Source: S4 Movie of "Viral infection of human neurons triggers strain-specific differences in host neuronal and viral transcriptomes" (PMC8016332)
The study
The authors infect human SH-SY5Y neuroblastoma cells, fully differentiated into neurons, with one of three HSV-1 strains (F, KOS or McKrae). They sequence host and viral RNA, measure proteins and examine the cells by microscopy.

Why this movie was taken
It is one of four matching time-lapse series (mock, F, KOS, McKrae) made to look at neuronal morphology during infection. This one shows the McKrae strain; the mock-infected control is a separate movie. Cells were incubated with virus for 1 hour (multiplicity of infection 10, according to the general methods), then given fresh medium and imaged in a stage-top incubator. Single panel, transmitted light (called brightfield in the paper), greyscale, with no fluorescent marker, 20X. The paper describes uninfected cultures as small clusters of neuronal cell bodies with networks of neurites running between them. One image per hour for 24 hours, 24 frames; no clock or scale bar is visible in the frames supplied, and the exact time of the first frame after infection is not stated.

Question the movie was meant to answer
Does the appearance or arrangement of the cell bodies and neurites change over a day of infection with this strain and, if so, how and when?

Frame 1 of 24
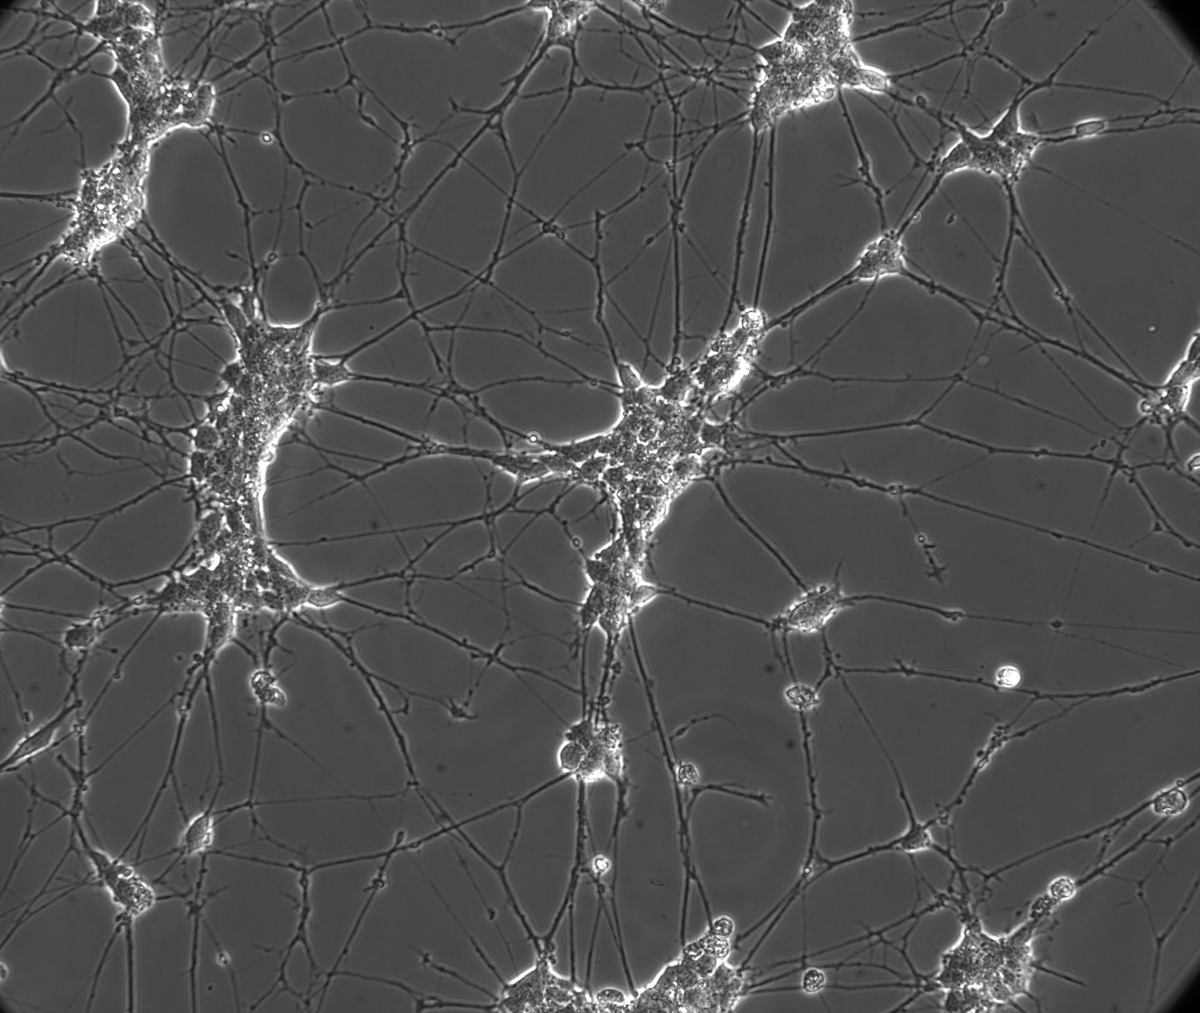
These are human SH-SY5Y neuroblastoma cells differentiated into neurons, which gather their cell bodies into ganglion-like clusters and wire them together with neurites. In neurons generally, microtubules and neurofilaments support each neurite and carry cargo between soma and tip, while adhesion to the substrate and to other neurites holds the network under tension. HSV-1 exploits this layout: in other work, incoming capsids travel along microtubules toward the nucleus, apparently on dynein (PMC5850399), where viral genes are expressed in a cascade, host transcription and protein synthesis are suppressed, and the cytoskeleton and adhesions are later remodelled. The movie asks whether McKrae infection visibly disturbs the somata or their connections within a day.

At this first time point the culture still looks structurally intact. The clusters are broad, spread and angular, drawn out where neurite bundles leave them, and many somata remain packed together rather than rounded apart. Neurites form a dense, continuous mesh; many curve, branch and cross freely, so much of the network is held along its length by the substrate and by its branch points, and some end in splayed, growth-cone-like tips. Small swellings along them, and a few rounded, refractile cells, probably reflect ordinary varicosities and background loss or loose attachment. With high-multiplicity exposure, many cells have probably already taken up virus, but unlabelled transmitted light cannot show entry or viral gene expression.

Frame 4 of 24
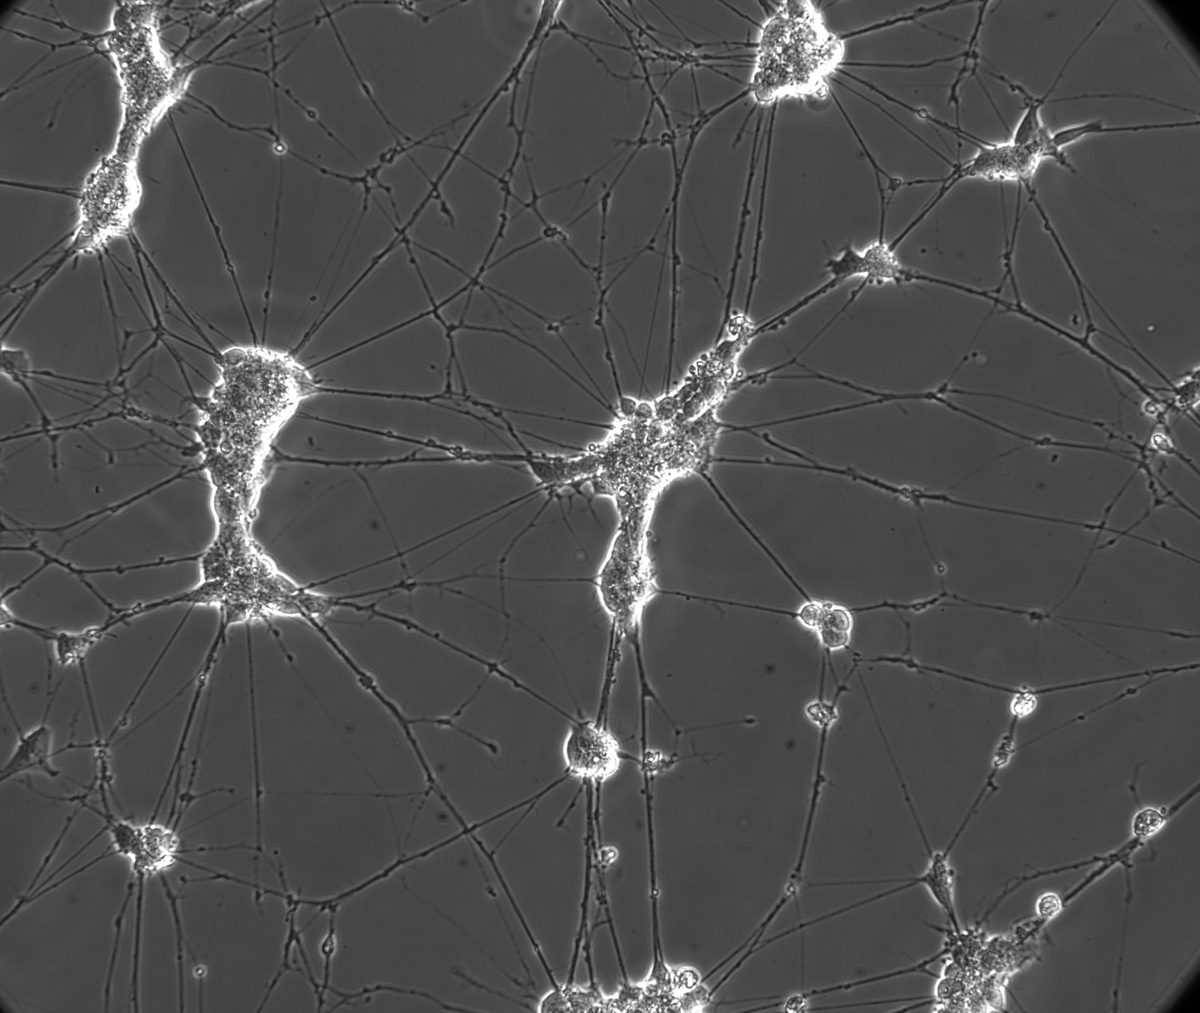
The neurons are pulling their clusters inward while the neurites stay anchored, so tension now seems to outweigh adhesion to the substrate. Over about three hours the broad, angular clusters lose roughly a quarter of their spread area and narrow into smooth-edged, brighter masses, consistent with thicker, rounder tissue. The large cluster on the left draws back from its upper attachments, mostly in the last two hours, and the pair of cells just below it is drawn toward it and apparently absorbed. A small spread cell group to the right of the central cluster also rounds into distinct spheres.

Many fine side branches disappear, and curved, branching connections give way to straight, radial cables, suggesting that weaker contacts detach while stronger bundles bear the load. The main network is therefore remodelled rather than broken. Actomyosin contraction plus weakened adhesion probably drives this. In the mock series, clusters do not shrink over the same images, so medium exchange or handling alone is an unlikely cause. Early infection could trigger it: in other neurons HSV-1 first drives actin assembly through ROCK-LIMK signalling to cofilin (PMC5850399). Each condition is one field, however, and no marker here shows which cells are infected.

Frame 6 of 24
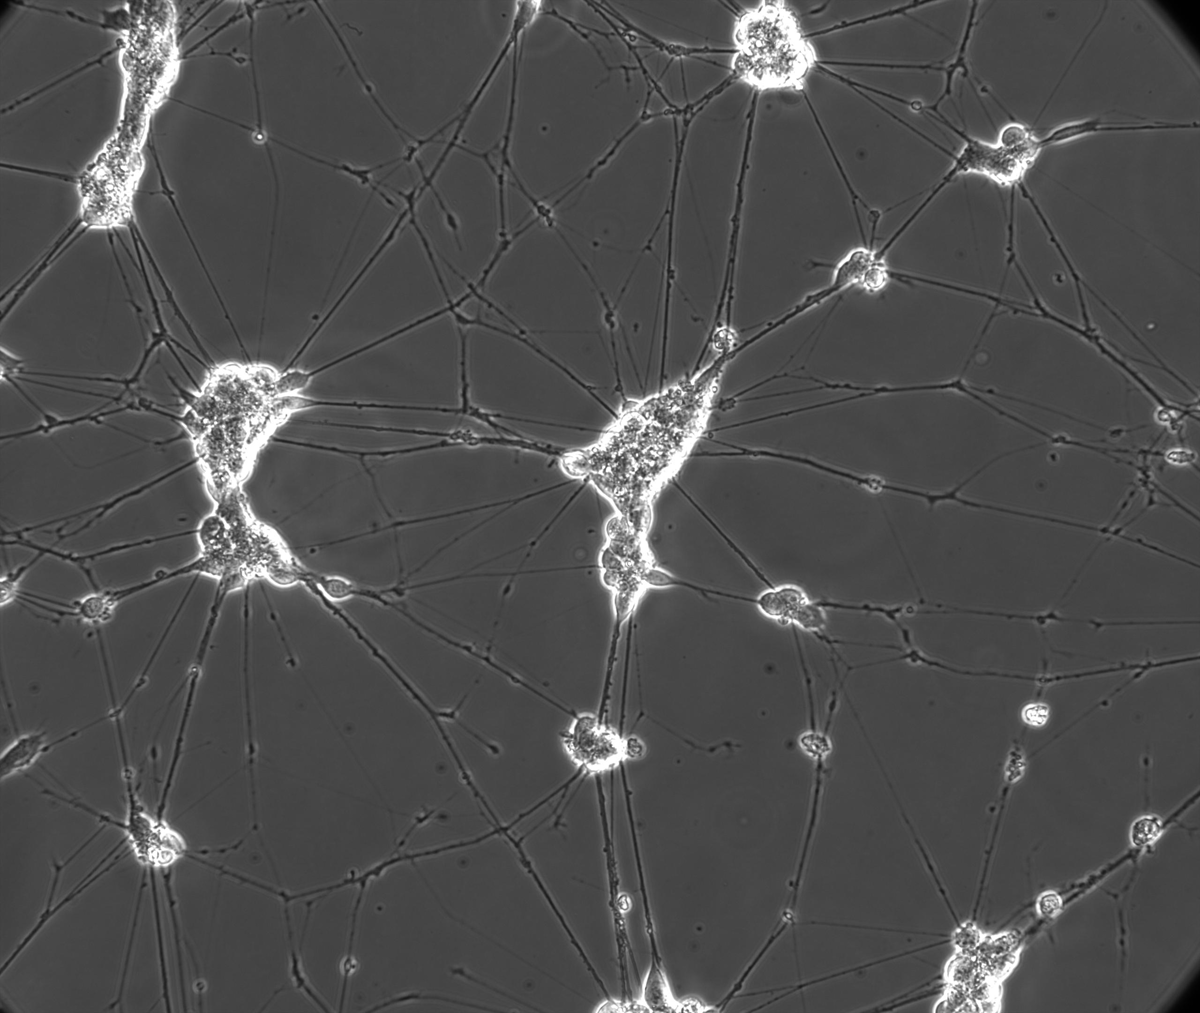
Individual neurons are now rounding within the contracting clusters while staying attached to one another, as expected if cortical tension pulls each soma toward a sphere and hold on the substrate weakens further. By the second hour, the smooth cluster edges have become scalloped as separate somata bulge out. The left cluster narrows to a thin waist between two lobes, while the central one draws in its left arm and its lower stalk turns into a string of rounded cells. The lower-right cluster likewise loses its spiky, spread margin. Sharper cell outlines argue against widespread fusion so far.

The cell group right of the central cluster, which earlier rounded into spheres, has elongated along its neurite again, so that rounding was reversible and these cells still remodel.

More fine branches are lost, but thick cables stay continuous and straight, so somata and weak contacts change before the main neurites. Virus-induced changes in cortical actin and adhesion fit this order. Mock-treated clusters neither shrink nor become scalloped over the same images, which favours infection over handling, although the molecular cause is not shown.

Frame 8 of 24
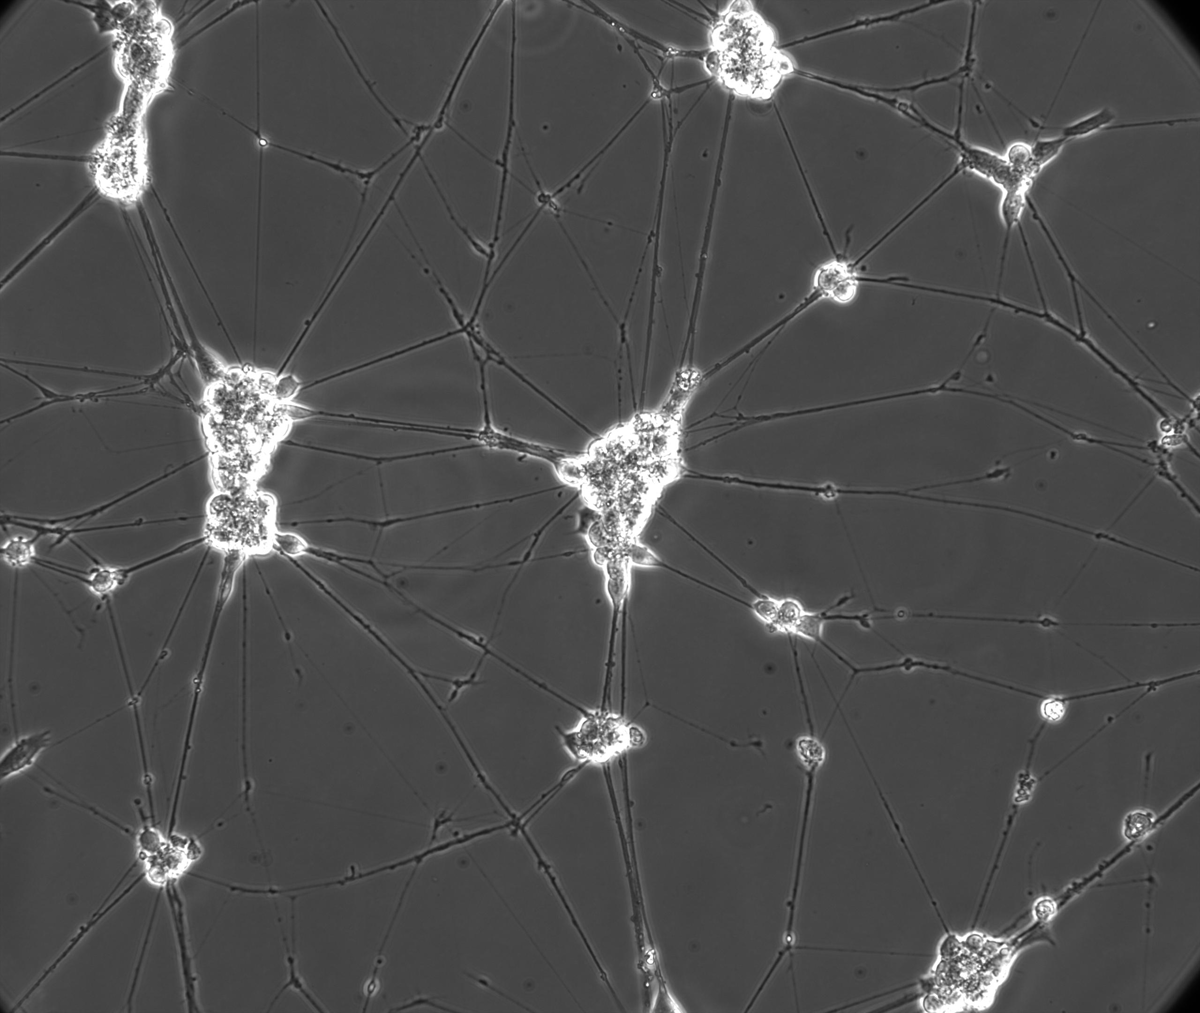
The neurons keep compacting, and their clusters now merge along their length instead of coming apart. Within the first hour the left cluster's lower lobe draws up and its thin waist thickens, so the two lobes become one stubby column. The central cluster likewise takes in most of its stalk of rounded cells and shortens its upper arm. Cell-cell cohesion, together with cortical contraction, therefore appears to outweigh grip on the substrate.

Neurites adjust to the moving somata. Between the two clusters, separate strands zip together into a tighter cable, while more fine branches disappear, leaving a sparser network whose main cables remain continuous. In cultured olfactory axons, shaft-to-shaft adhesion drives such zippering and tension opposes it (PMC5478281), so adhesion between these strands probably still exceeds the pull separating them; converging anchor points may help.

The response is uneven: the upper-right group pushes a tapered cell down a neurite, and its opposite side stretches out to meet a spindle-shaped cell already sitting on another neurite, so some cells remain motile. Mock-treated clusters hold their area over this period, so aggregation under tension alone is a poor explanation; infection-linked loss of adhesion or increased contractility is more likely.

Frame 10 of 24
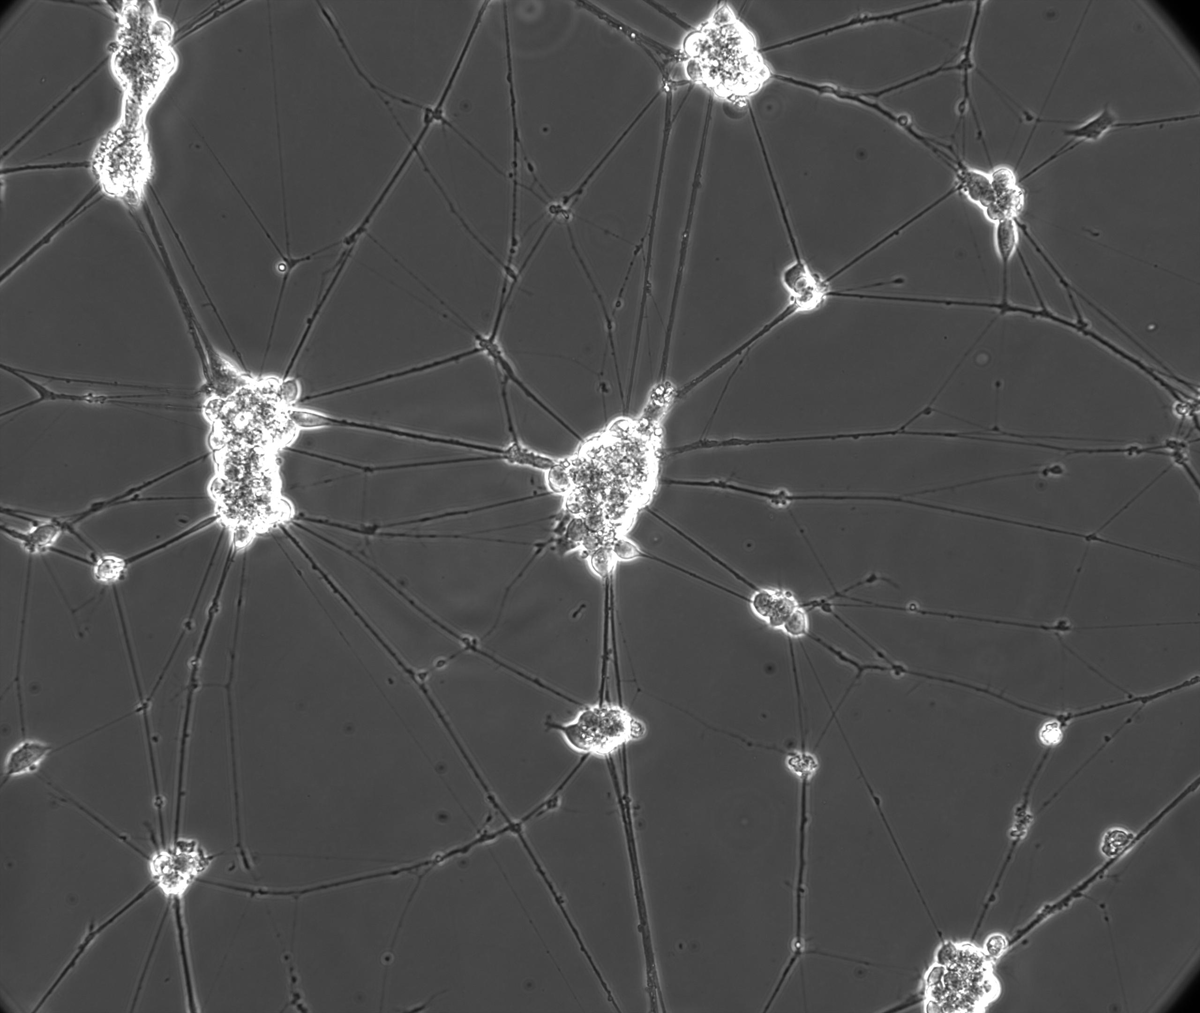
The neurons are completing compaction, with clusters now covering only about half to two thirds of their starting area, and the load-bearing network still holds. In the first hour the left cluster's two lobes fuse into an even column; over the second, it takes in its lower tail and the central cluster absorbs its stalk. Single somata still bulge from both, so the cells stay distinct within cohesive tissue.

Neurites transmit this pull. The paired strands between the two clusters close into one cable within the first hour, and the central cluster and the small cell group above it shift toward the left cluster. A short cross-link between two lower cables shortens and kinks one of them, showing it bears tension, while a fine, blunt-tipped branch below the left cluster retracts.

The upper-right group draws back the side that had reached the spindle-shaped cell, leaving that cell alone on its neurite, but its tapered cell stays stretched along another neurite. Main cables remain continuous without widespread beading, so this looks like retraction and weakened substrate grip, not yet axonal degeneration. Mock-treated clusters have not shrunk by this point, so infection is the likelier trigger, although nothing here shows which cells carry virus.

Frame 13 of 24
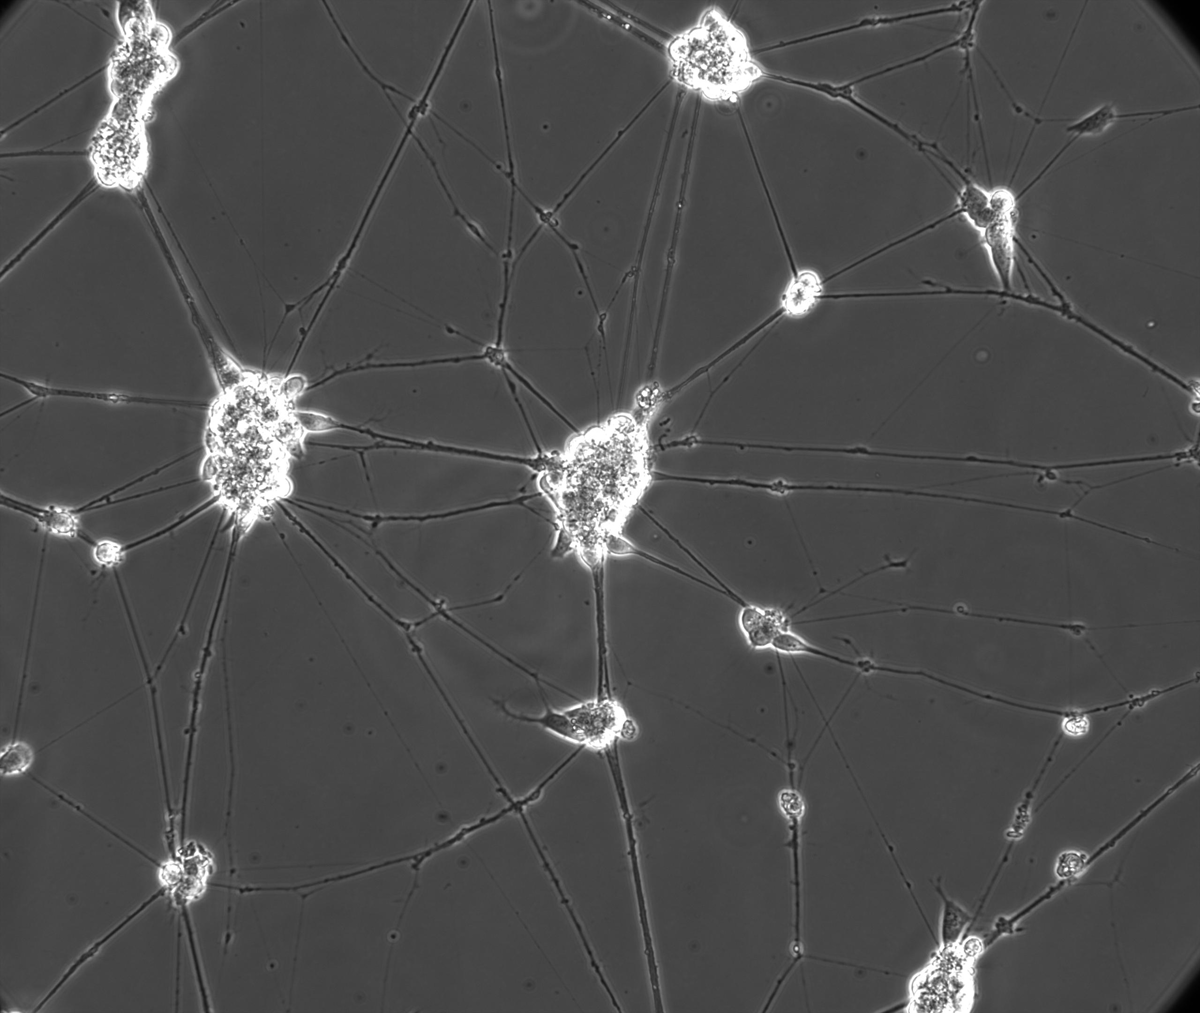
The neurons have essentially finished compacting and now mostly rearrange along the network, with some cells building new protrusions. Total cluster area holds level while visible neurite length falls by about a fifth. The left cluster fills out from a column into an oval, and the central cluster smooths its outline as it draws in its upper arm, leaving one granular, rounded cell on the neurite.

The small cluster below it steadily lengthens a process from a stub to a forked, growth-cone-like arm over three hours. From the first hour, a cell on the lower-right cluster also pushes out a spread, angular protrusion. Such growth needs working actin and membrane supply, so these cells are not simply collapsing. It may be ordinary exploration, since mock-treated neurons also extend processes and flatten, but alphaherpesvirus US3 kinase induces projections in other cells (PMC13431605), so infection could also drive it.

Neurites keep zipping: the strands beneath the central cluster close into one cable, as do pairs beside the left cluster, which contributes to the thinning mesh. Single somata slide along cables, one toward the lower-right cluster. Main cables stay continuous, so I still see remodelling without fragmentation or obvious mass lysis.

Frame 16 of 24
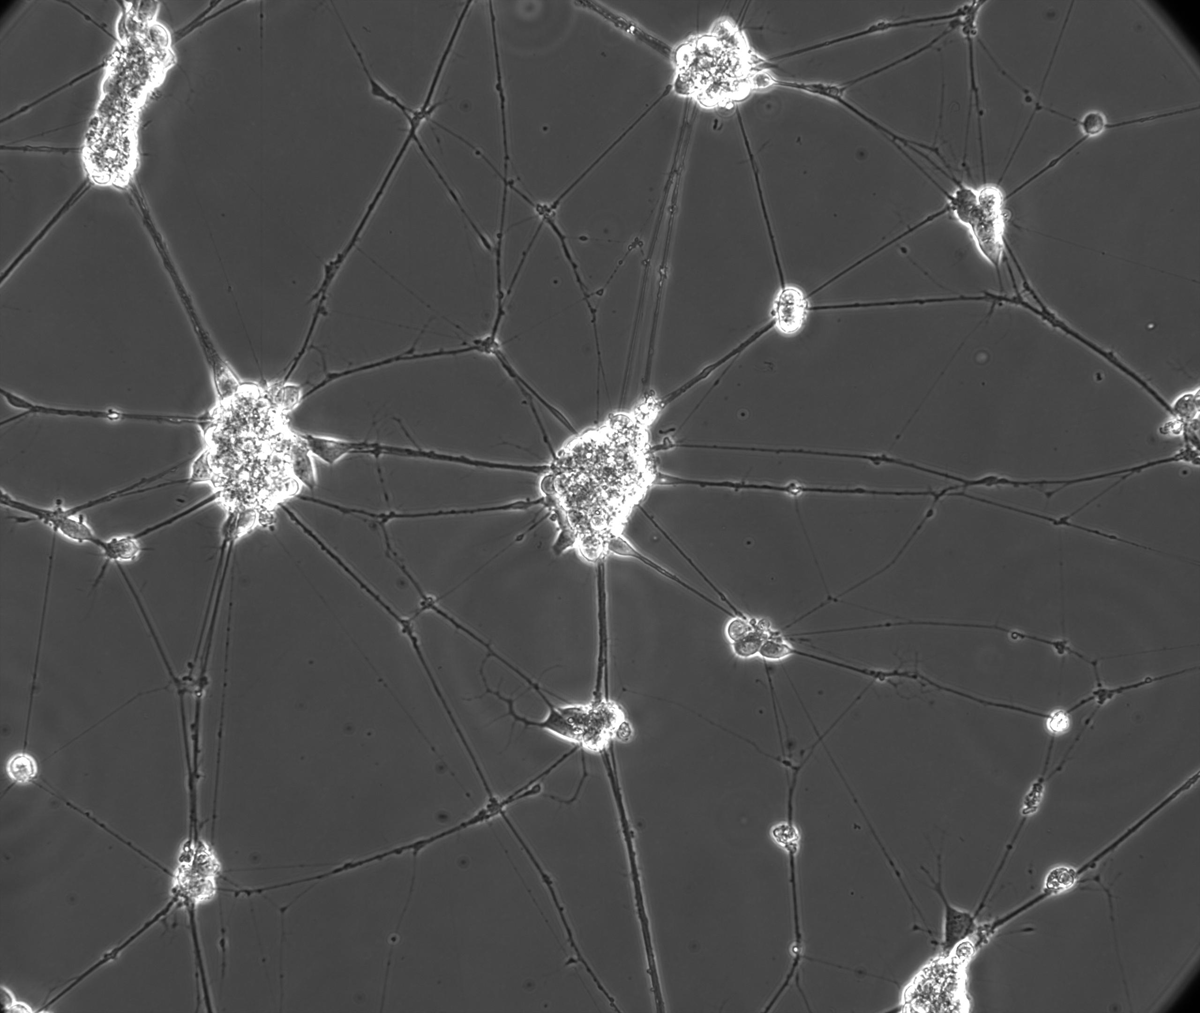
The neurons are now spreading and growing as well as compacting, so substrate grip has not been lost for good. The left cluster rounds up further, yet cells at its margin flatten into angular protrusions on several sides, and two rounded somata just outside it elongate along their neurite, one in the first hour and the other in the last.

The forked arm below the central cluster keeps branching into fine, curling tips. A blunt-tipped process from the small group right of it advances each hour and in the last meets a long cable, where two cables also join. This needs actin-driven advance and working adhesion; a rebound from early stress or virus-induced protrusion could both explain it.

Responses still differ between cells: the spindle cell at upper right rounds into a sphere over the last two hours, perhaps detaching, infected or dying. Meanwhile the central cluster absorbs the granular cell on its upper arm. Main cables stay continuous, so widespread degeneration is still not visible.

